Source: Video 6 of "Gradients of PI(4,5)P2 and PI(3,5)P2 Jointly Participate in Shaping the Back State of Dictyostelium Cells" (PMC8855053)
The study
The authors study Teep1, a protein with two PH domains, in Dictyostelium cells, and test whether membrane phosphoinositide lipids affect where it is located.

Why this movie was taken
It is part of a test of lowering two lipids in the same cell. The cell is a pikfyve- mutant, lacking the kinase on which most PI(3,5)P2 depends, and is treated with latrunculin A to disrupt the actin cytoskeleton. Left panel, red: mCherry-FRB-Inp54, a phosphatase specific for PI(4,5)P2. Right panel, green: Teep1-GFP in the same cell. The cell also carries an unlabelled membrane-anchored FKBP; rapamycin is used to link FRB to FKBP and so bring Inp54 to the plasma membrane. Rapamycin is added at 02:15. Frames are 15 s apart; the printed clock (min:s) runs from 00:00 to 23:00. Scale bar 5 µm. A companion movie shows the same test in wild-type cells.

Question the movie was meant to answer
Does the distribution of Inp54 and of Teep1 in the cell change after rapamycin is added, and if so when, where and by how much?

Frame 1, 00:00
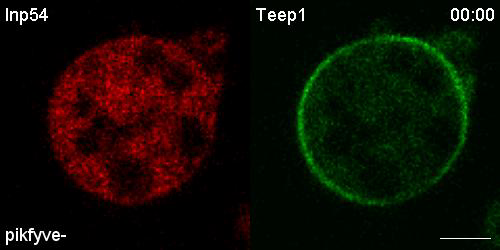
This Dictyostelium cell is holding Teep1 at its plasma membrane while the phosphatase that could remove one possible lipid anchor, PI(4,5)P2, is still free in the cytosol. PH domains often tether proteins by binding phosphoinositide headgroups, and a bound protein usually exchanges with a cytosolic pool, so losing the lipid should shift Teep1 inward. Teep1-GFP forms a nearly continuous rim, weaker along one lower flank, over a dimmer cytosolic pool. Because this mutant lacks PIKfyve, the rim shows that Teep1 can bind the membrane without normal PI(3,5)P2 synthesis. Latrunculin has probably dismantled most F-actin, which fits the round outline, although a few faint lobes carrying both proteins lie against one flank; Teep1 therefore seems to need neither an intact actin cortex nor a front and back to bind.

Inp54 fills the cytoplasm without a rim, as expected before rapamycin links its FRB to the membrane-anchored FKBP. Both proteins are excluded from several dark compartments, probably vacuoles; swollen endosomal compartments are typical of PIKfyve loss in other work (PMC10309190), though one could be the nucleus.

Rapamycin will bring Inp54 to PI(4,5)P2. If that lipid holds Teep1, the rim should fade as the cytosol brightens; if other lipids or proteins suffice, it should persist.

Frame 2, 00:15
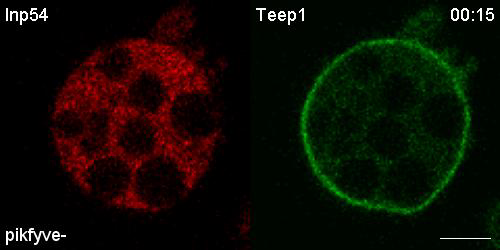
Both proteins stay in their pre-rapamycin places: Inp54 is cytosolic with no rim, and Teep1 still lines the plasma membrane. The Teep1 flank that looked weaker at 00:00 is now nearly as bright as the rest, so that dip was probably not a lasting difference in binding sites.

The cytoplasm is now seen as strands packed between at least six large, rounded compartments that exclude Inp54 and Teep1 alike. Most are probably swollen endolysosomal vacuoles, as expected without PIKfyve; vacuoles drifting through the fluid cytoplasm, or a small focus shift, explain their appearance within 15 s better than new swelling. Teep1 forms no rim around them, so its binding is selective for the plasma membrane.

The faint lobes carrying both proteins still lie against one flank, perhaps blebs or a ruffle that survived latrunculin, although a neighbouring cell fragment is possible.

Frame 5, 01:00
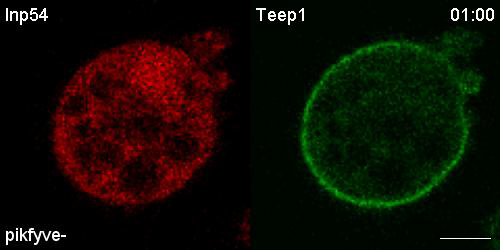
The resting state persists before rapamycin: Inp54 stays cytosolic without a rim, and Teep1 stays on the plasma membrane. The Teep1 rim is a little thinner and less even by 01:00, but this is pre-drug variation that any later loss must exceed.

Inside the cell, the vacuoles keep trading places within 15 s and become less distinct by 01:00, most likely because they drift through the optical section, or the focus shifts, rather than because they shrink. Actin loss probably leaves them freer to move. Inp54 looks brighter in one area near the lobed flank, with no matching Teep1 enrichment; it may be deeper, vacuole-free cytoplasm or perhaps the nucleus, but it is not membrane recruitment.

The lobes change shape, and the nearer one becomes rounder and brighter. The Teep1 rim weakens and dents at their base, which favours blebs or residual protrusions of this cell over a neighbouring fragment. Such a local gap should not be mistaken for lipid-dependent release.

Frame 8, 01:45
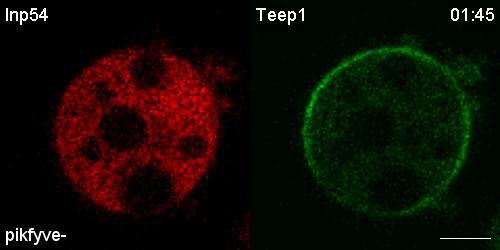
Still before rapamycin, Inp54 remains cytosolic and Teep1 stays mainly on the plasma membrane, so neither protein has made a lasting switch. Teep1's rim is nevertheless patchy from moment to moment: it weakens along the upper, lobed flank at 01:30, then recovers there while fading along the bottom edge by 01:45. Membrane tilting through the optical section could explain this, because the cytosolic Inp54 boundary looks blunter along the first gap; but the boundary beside the second gap is as crisp as elsewhere, so brief local release of Teep1 is equally possible. Speed does not decide between them: in a latrunculin-treated wild-type cell of the same study, cAMP strips Teep1 from the membrane within 6 s and it is back by 30 s. Only a loss that lasts well beyond these flickers should therefore be linked to the drug.

The vacuoles sharpen again, the central one reaching about 4–5 µm across, which supports drift through the section rather than shrinkage at 01:00. Their outlines still lack Teep1. The Inp54-rich area now broadens and merges with surrounding cytoplasm, so it could be vacuole-free cytoplasm or the nucleus.

The rounder lobe flattens while small, faint projections appear elsewhere along the edge, consistent with weak blebbing or residual protrusion despite latrunculin.

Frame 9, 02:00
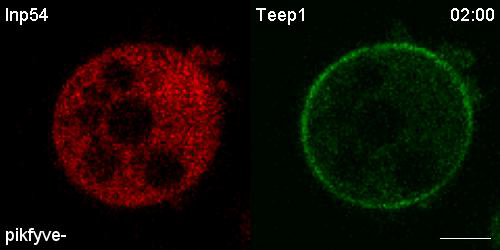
The system is still in its resting state in this last frame before rapamycin, so this is the baseline for judging the drug. Inp54 remains cytosolic with no rim. Teep1 again lines almost the whole plasma membrane, at nearly four times the cytosolic level on average, and the lower edge that had faded at 01:45 has refilled within 15 s. That quick recovery rules out a lasting loss of binding sites there, but not a brief release and rebinding of Teep1.

The vacuoles are rearranged again: the central one keeps its size of about 4 µm, the small one near the lobed flank is no longer in view, and the others shift or blur. Inp54-rich cytoplasm now fills that flank without vacuoles, as expected if these compartments drift through the section. A faint, short Teep1 arc borders the upper edge of the lower vacuole. It could be a trace of vacuolar binding, but it is barely above the cytosolic noise and seen only once, so selectivity for the plasma membrane still stands.

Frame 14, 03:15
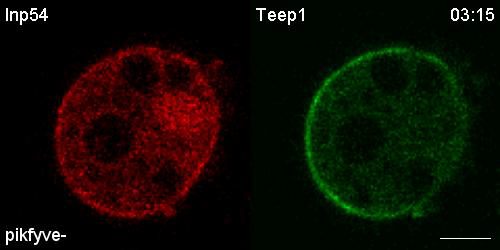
Rapamycin is now bringing Inp54 to the plasma membrane, and Teep1 is weakening on one side. Inp54 shows a faint edge by 02:30, 15 s after addition, and a thin, nearly continuous rim from 02:45, about 1.6 times the cytosol, while the cytoplasm dims. This fits FRB being captured by membrane-anchored FKBP as Inp54 diffuses past. A compact Inp54-rich region is left behind near the lobed flank without matching Teep1 enrichment. It is probably the nucleus, whose Inp54 must exit before capture.

Teep1 still lines the far side strongly, but from 02:45 its rim weakens on the lower flank, and by 03:00 along much of the lobed side, as its cytosolic pool brightens by roughly a third. Inp54 outlines that same edge, so membrane tilt alone is a poor explanation. Early release after PI(4,5)P2 loss is possible, but no lipid reporter shows the loss. A second explanation has to be kept: in the wild-type companion cell, Teep1 also leaves one side between 02:45 and 03:45, before any Inp54 rim can be seen, and then returns. Such a dip may be a spontaneous fluctuation or a response to the addition itself, so a lasting loss is needed before blaming Inp54.

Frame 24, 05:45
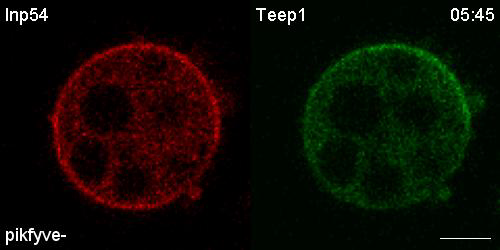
Teep1 is now losing much of its hold on the plasma membrane, unevenly, as Inp54 goes on concentrating there. Inp54's rim is continuous by 04:00, and its compact pool fades until it is barely distinguishable by 05:00, as expected if nuclear Inp54 leaves and is captured, though drift out of the section would look the same.

Teep1 still lines nearly the whole edge at 04:00, then by 04:30 its far-side rim sinks close to the cytosolic level, taking the average rim from nearly three times the cytosol to less than two. The lobed side, whose refilling shows that its earlier weakening was not lasting release, now keeps Teep1 longest. This arc shifts from the lower flank toward the upper lobed edge by 05:45.

PI(4,5)P2 loss may weaken binding, but the far side that has lost Teep1 carries about as much Inp54 as the lined edge at 04:30, so something else must pattern the remainder. (On the lower lobed flank at 05:30–05:45 both proteins are weak, so focus may contribute there.) In other latrunculin-treated Dictyostelium cells, PTEN circulates around the edge as a crescent (PMC3199247) and alternates with PIP3 (PMC6203803); similar domains could explain this arc, and perhaps the pre-drug weak sectors. Released Teep1 does not clearly rim the vacuoles.

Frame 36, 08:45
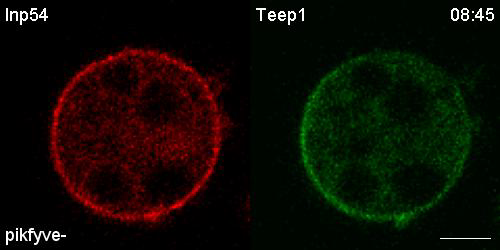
Teep1 is not simply letting go of the plasma membrane: its bound arc is travelling around the cell and re-forming where Teep1 had been lost. The arc passes from the upper lobed edge over the top to the upper far side by 06:15–06:45, then fills the far side and its lower flank by 08:15, while the lobed side sinks near cytosolic level. So the lobed arc at 05:45 was not just the last remnant of a fading rim.

Inp54's rim is thin along the lower lobed flank until about 06:30, but is even all round from 07:00, while Teep1 stays off that flank and strong on the far side. Inp54's position therefore cannot explain the arc. The lobes stay on the same flank, which argues against rotation of the whole cell. Teep1 probably exchanges with the cytosol and rebinds wherever a moving membrane state favours it. A PTEN-rich state is a better guess than a PIP3-rich one: in a latrunculin-treated cell of the same study Teep1 leaves the membrane on cAMP stimulation, as PTEN does in other work (PMC6203803). If Inp54 is active here, PI(4,5)P2 loss with PIKfyve absent has not abolished binding, though neither lipid is measured.

A faint Inp54-rich area is in view again inside the lobed flank at 08:45, probably the same nucleus-like region, which had not emptied completely.

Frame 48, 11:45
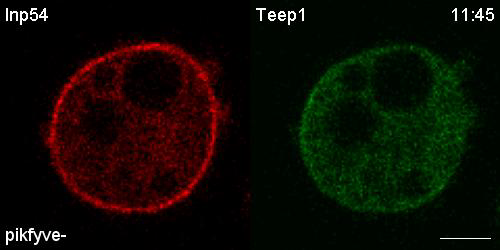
Teep1's bound arc completes its trip around the membrane, then weakens. From the far side it spreads along the lower flank and at 09:15 Teep1 briefly lines almost the whole edge; by 09:30–09:45 the far side empties and the arc covers the lobed side from the bottom to the upper lobes. That is roughly one circuit in four minutes since 05:45. The arc then stays on the lobed side until 11:00 instead of starting another lap. Repeated loss and refilling in sequence favours a travelling membrane state over one-way release, probably a PTEN-rich domain directing where Teep1 rebinds from the cytosol.

By 11:15–11:45, the lobed-side arc fades to near cytosolic level, leaving a faint rim mainly on the far side and top, against relatively brighter cytosol. This could be a pause between domains or a deeper loss of binding; whether a strong arc returns will tell. Inp54 stays on the whole membrane, including the bare lobed side, and its faint compact area remains visible inside the lobed flank until about 10:15, consistent with slow exit from the nucleus.

A vacuole about 6 µm across now lies under a slightly bulging upper edge. Drift, growth or fusion could explain it, and Teep1 still does not outline it.

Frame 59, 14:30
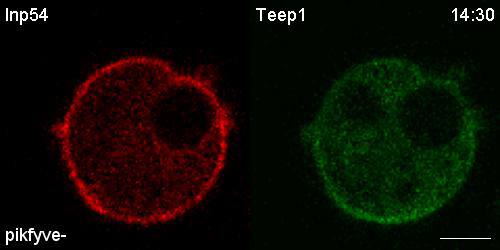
Teep1 is rebinding the plasma membrane in a new travelling arc, so the fade at 11:45 was a pause between domains rather than a deeper, lasting loss of binding. The faint rim on the upper far side strengthens along the far flank by 13:00, then spreads round the lower far edge and along the bottom, and from 13:30 to 14:15 it continues up the lower lobed side to the lobes while the top falls close to cytosolic level. At 14:30 both ends draw back and the strongest binding is along the bottom. The direction is the same as before, and Teep1 reaches the far and lower flanks roughly five minutes after the previous pass. That supports a recurring membrane state, probably a PTEN-rich domain, that sets where Teep1 binds; in other latrunculin-treated cells PTEN crescents circulate about every 5.8 minutes (PMC3199247).

Inp54 still covers the whole edge, bare or Teep1-lined. Its continued recruitment therefore does not prevent rebinding, although PI(4,5)P2 itself remains unmeasured.

The large vacuole moves from beneath the top to the lobed flank, where the membrane bulges over it with a notch alongside by 14:30. The softened cortex probably yields to it, and Teep1 still does not outline it.

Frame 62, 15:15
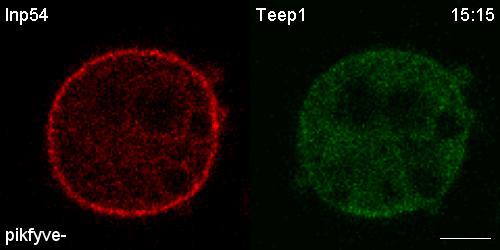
Teep1 is releasing from the plasma membrane again as its second travelling arc shrinks. The arc had reached the lobed side but does not settle there as the first did: the far flank loses its rim by 14:45, leaving a bright arc along the bottom. That arc weakens at 15:00 and is a short, faint patch by 15:15, when the average rim is only about 1.4 times the cytosol. The total Teep1 signal is unchanged and the cytosol stays bright, so Teep1 has moved from membrane to cytosol rather than bleached. The membrane state that favours binding, perhaps a PTEN-rich domain, has probably collapsed or paused, as around 11:45. Whether a third arc forms will show if this is another pause or binding is wearing out under sustained Inp54 recruitment.

Inp54 still rims the whole cell, including the edge Teep1 has just left, so its own coverage does not explain the timing.

The notch beside the large vacuole is gone by 14:45 and the outline becomes rounder, so the indentation was transient. Several smaller vacuoles come into the section, probably by drifting, and none gains a clear Teep1 rim.

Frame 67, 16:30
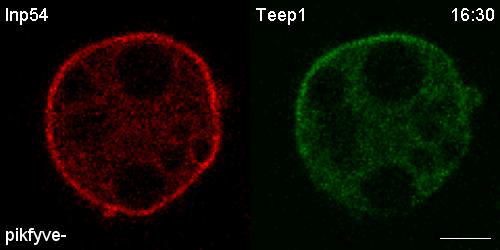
Teep1 is rebinding the plasma membrane in a third arc, so the fade at 15:15 was another pause, not binding wearing out. The remnant along the bottom lingers at 15:30, then a faint rim appears on the upper far side by 15:45. It spreads over the top by 16:00–16:15 and becomes a strong arc from the far flank across the top by 16:30, while the lower edge and much of the lobed side stay near cytosolic level. The previous arc also began on the upper far side, so a PTEN-rich domain may re-ignite there; this arc's direction of travel is not yet clear.

Inp54 still rims the whole cell, including under the new arc, so more than 13 minutes of recruitment has not stopped Teep1 rebinding.

The lower edge flattens at 15:45, with a small projection where Inp54-bearing membrane probably folds, then rounds out again. Large vacuoles come to lie beneath the top and bottom by 16:15, still without Teep1 rims.

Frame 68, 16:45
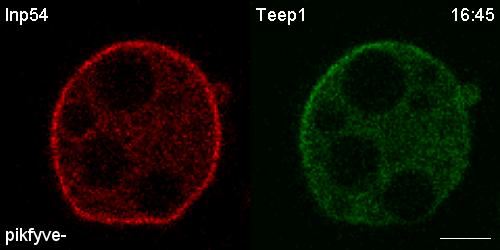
Teep1's third arc holds its place on the far flank and across the top, with about the same strength as at 16:30, and creeps a little further down the far side; the lower edge and lobed side stay near cytosolic level. Teep1 is probably still exchanging between cytosol and membrane within a favouring state, perhaps a PTEN-rich domain, that has barely moved. One 15 s step is too little to establish travel, so the arc's direction remains open.

Inp54 stays on the whole membrane, including the lower edge, which flattens again, probably because the actin-poor cortex yields easily. A short Inp54-rich line also borders a small vacuole near the far flank. It may be a thin strand of cytoplasm squeezed between vacuoles or some Inp54-bearing internal membrane; Teep1 has no matching line there.

The vacuoles rearrange again: the top one shifts toward the far side, and another large one sharpens near the lower far flank. Teep1 still rims none of them, so its rebinding remains confined to the plasma membrane.

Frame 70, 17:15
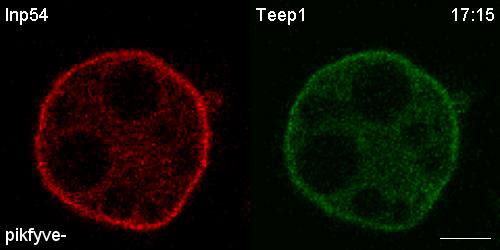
Teep1 is now rebinding most of the plasma membrane, with the third arc spreading into a nearly continuous rim rather than travelling as a compact patch. At 17:00 Teep1 still favours the far flank and top, with a fainter rim extending round the lower far edge, while the lobed side stays close to cytosolic level. By 17:15 the lobed side and bottom have also filled in while the far flank weakens, so the rim is as even as during the handover at 09:15, at a little over twice the cytosolic level. The favouring membrane state, perhaps a PTEN-rich domain, has probably expanded in both directions, so no single direction of travel can be assigned.

Inp54 remains all round the edge, so Teep1 can rebind almost everywhere despite sustained phosphatase recruitment; any remaining PI(4,5)P2 is unmeasured.

The Inp54-rich line beside the small vacuole does not persist, favouring a strand of squeezed cytoplasm over internal membrane. The vacuoles keep rearranging without Teep1 rims, and the lower lobed flank flattens as the soft cell deforms.

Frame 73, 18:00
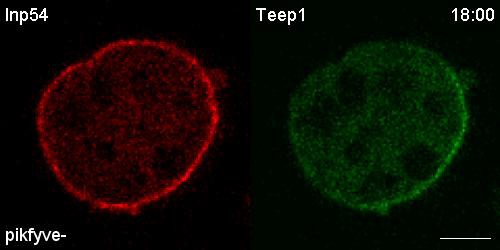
Teep1 is again confined to part of the plasma membrane, its nearly continuous rim having given way to an arc on the side opposite where the third wave began. The upper far edge loses Teep1 first, by 17:30, then the far flank by 17:45, leaving a strong arc from the bottom up the lobed side at 18:00. Emptying from the top down the far flank fits the circuit direction of earlier passes, but the arc's upper lobed end also shortens between 17:30 and 18:00, so the domain contracts from both ends rather than simply moving on. The favouring membrane state, perhaps a PTEN-rich domain, has probably expanded and then withdrawn while Teep1 exchanges with the bright cytosol.

Inp54 rims both regions sharply, so membrane tilt or uneven recruitment does not explain the loss.

The soft cell becomes pear-shaped, then forms a rounded upper bulge beside a notch; Inp54 lines the bulge, but Teep1 barely does. The large far-side vacuole leaves the section between 17:45 and 18:00, too abruptly for simple shrinkage, so it probably drifted.

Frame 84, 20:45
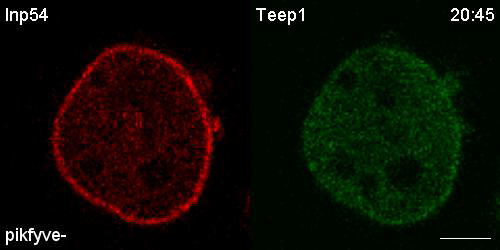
Teep1 is in another low-binding phase: its lobed-side arc collapses and only a weak rim returns. The arc still lines the bottom and lower lobed flank at 18:30, thins by 19:00 and leaves mainly a faint rim on the lower far flank at 19:30. By 19:45 almost all Teep1 looks cytosolic. A modest rim crosses the top at 20:15, but instead of becoming a strong arc it gives way to a faint, patchy edge by 20:45. The favouring membrane state, perhaps a PTEN domain, has probably collapsed and restarted weakly; whether binding is now wearing out or only pausing is open.

Inp54 still rims the whole cell throughout this cycle. It also marks a small bleb or fold on the lobed flank from 18:30, where Teep1 is barely enriched.

A vacuole nearly 6 µm across is back on the far side by 18:30, the same size as the one that vanished after 17:45, supporting drift rather than shrinkage. At 20:45 a small Teep1 spot sits by the lower far edge, perhaps a fold or vesicle, but it is seen only once.

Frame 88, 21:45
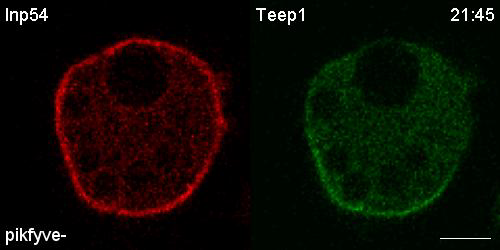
Teep1 is rebinding the plasma membrane once more, so the low-binding phase at 20:45 was another pause rather than binding wearing out. A weak rim covers much of the edge at 21:00, patches on the far flank and along the bottom strengthen by 21:15, and a clear arc spans the lower membrane by 21:30. At 21:45 the arc is strongest from the lower far flank to the bottom, while the top and upper lobed side stay near cytosolic level. Its lobed end weakens in that last step, opposite to earlier passes, but one step cannot establish a reversal. The favouring state, perhaps a PTEN domain, can still re-form more than 19 minutes after rapamycin, with Inp54 rimming the whole cell.

A vacuole about 6 µm across enters the section beneath the top by 21:00, too abruptly for growth alone. The membrane notches beside it, bulges over it at 21:15, then relaxes, as expected of a softened cortex. Inp54 lines the bulge, whereas Teep1 is weak there and does not outline the vacuole. The small Teep1 spot does not persist.

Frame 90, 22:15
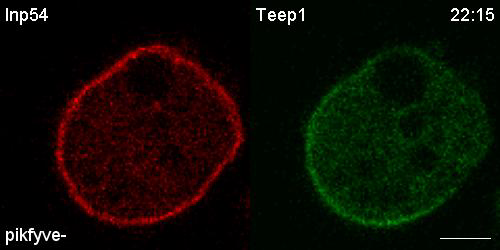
Teep1 is still bound in its re-formed arc, which now extends up the far flank, with a faint rim reaching the top, while the lobed side stays near cytosolic level. At 22:00 the arc still runs from the lower far flank along the bottom to the lower lobed edge, so the weakening I noted there at 21:45 did not last. By 22:15 that end has dimmed and the far flank is lined more evenly. This spread is opposite to earlier circuits, but a broadening domain, perhaps of PTEN, fits as well as a reversal. Inp54 rims Teep1-lined and bare membrane alike, 20 minutes after rapamycin.

The lobed flank forms a deep notch at 22:00, then smooths and bulges outward, as a cell with little cortical actin might. The large vacuole narrows to about 5 µm in section, probably by drifting. Teep1 and Inp54 share a faint streak or spot between it and a smaller vacuole, more likely squeezed cytoplasm than vacuolar binding.

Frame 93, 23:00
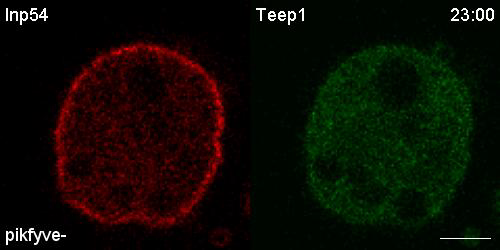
Teep1 is letting go of the plasma membrane again as its last arc collapses. The arc first contracts off the far flank and still lines the bottom and lower lobed edge at 22:30. By 22:45 only faint patches remain along the bottom and top, and by 23:00 almost all Teep1 looks cytosolic. Inp54 still rims the whole cell, so loss of the membrane from focus is unlikely; the favouring state, perhaps a PTEN domain, has probably switched off. Earlier collapses ended in rebinding, but the movie stops before showing whether this one does.

Across the movie, Inp54 first rims the membrane within a minute of rapamycin, goes on accumulating relative to the cytosol for about ten minutes, and stays. Teep1 changes from a nearly continuous rim, almost four times the cytosol, to intermittent, often travelling arcs averaging about half that, separated by largely cytosolic phases. Its binding is therefore weakened and repatterned, not abolished. The wild-type companion cell keeps a rim all round that declines slowly without such arcs, so latrunculin plus Inp54 does not always produce them; but with one cell of each kind, no lipid reporters and no rapamycin-free control, the cause stays open.

The soft lobed flank notches deeply at 22:45, then smooths. A small body outside the cell, rimmed by Inp54 but filled with Teep1, may be a shed fragment or part of a neighbour.

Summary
Teep1 exchanges between cytosol and plasma membrane, probably by PH-domain binding to phosphoinositides. Before rapamycin (00:00–02:00), it lines almost the whole membrane at nearly four times the cytosolic level, with brief weak sectors, although the cell lacks PIKfyve and latrunculin has probably removed most F-actin. Inp54 is cytosolic. After rapamycin at 02:15, FRB–FKBP linkage captures Inp54: a faint rim appears by 02:30, is nearly continuous from 02:45, strengthens relative to the cytosol for about ten minutes, and persists to 23:00.

Teep1 weakens locally from 02:45 but refills by 04:00, then loses its far-side rim by 04:30. The remaining arc circles the membrane from 05:45 to about 09:45, stays on the lobed side until 11:00, fades by 11:45, and re-forms at 13:00–14:30. Later arcs or near-complete rims appear at 16:30–18:30 and 21:15–22:30, between largely cytosolic phases at 15:15, 19:45 and 23:00. From 07:00 Inp54 covers bare and Teep1-lined membrane alike, so another membrane state, perhaps a PTEN-rich domain, probably sets where Teep1 rebinds.

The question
Largely answered for location, not for cause. Inp54 moves from cytosol to the whole plasma membrane: its rim is about 1.6 times the cytosol by 02:45, 2 by 04:00 and 3 by about 13:00 (compare 00:00, 03:15 and 14:30). Teep1 changes later and incompletely: its average rim falls from 3.8 times the cytosol to below 2 by 04:30, then swings between about 1.3 and 2.5 as arcs come and go (14:30, 18:00), ending almost wholly cytosolic at 23:00. Total Teep1 hardly changes, so this is relocation, not bleaching. A single late frame would mislead, because binding repeatedly returns.

The wild-type companion cell, also in latrunculin, loses less: apart from a partial dip at 02:45–03:45, before Inp54 is visible at its membrane, it keeps a rim all round that declines from nearly 4 to about 2.3 by 24:00, without travelling arcs. This fits a larger loss when PIKfyve is also missing, but it is one cell against one cell, Inp54 arrives more slowly in the wild type, and neither lipid is reported. There is no rapamycin-only or inactive-phosphatase control.

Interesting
Teep1 binds in recurring, partly travelling arcs; the first circuit takes about four minutes, and any given flank usually refills after about four to five minutes. I am confident of the recurrence, less so of a fixed direction: the first two passes run the same way, while later arcs spread and shrink from both ends. In latrunculin-treated Dictyostelium, PTEN crescents circulate about every 5.8 minutes (PMC3199247), opposite PIP3 (PMC6203803). Teep1 probably follows the PTEN side, since in a latrunculin-treated wild-type cell cAMP drives it off the membrane within 6 s and it is back by 30 s. PI(4,5)P2 stabilises PTEN on membranes in vitro (PMC7048775), so Inp54 might act on Teep1 partly through PTEN. Co-imaging Teep1 with PTEN and a PIP3 reporter, with and without rapamycin, and in pten- cells, would test this.

Inp54 leaves a compact internal region slowly: it fades by 05:00 but is faintly visible again at 08:45–10:15, so it was probably partly out of section rather than empty. This is probably nuclear Inp54 waiting to exit; I am moderately confident, and the wild-type cell shows a similar region. A nuclear marker, or Inp54 with a nuclear export signal, would test it.

Large vacuoles, up to about 6 µm across, press beneath the membrane, which bulges and notches (14:30), yet Teep1 gives them no sustained rim. The bulging suggests a softened cortex, and the missing rim suggests Teep1 does not read the lipids left on these vacuoles. I am moderately confident, but vacuoles that can make PI(3,5)P2 are the key comparison. A vacuole marker in wild-type and mutant cells, with and without latrunculin, would test both ideas.

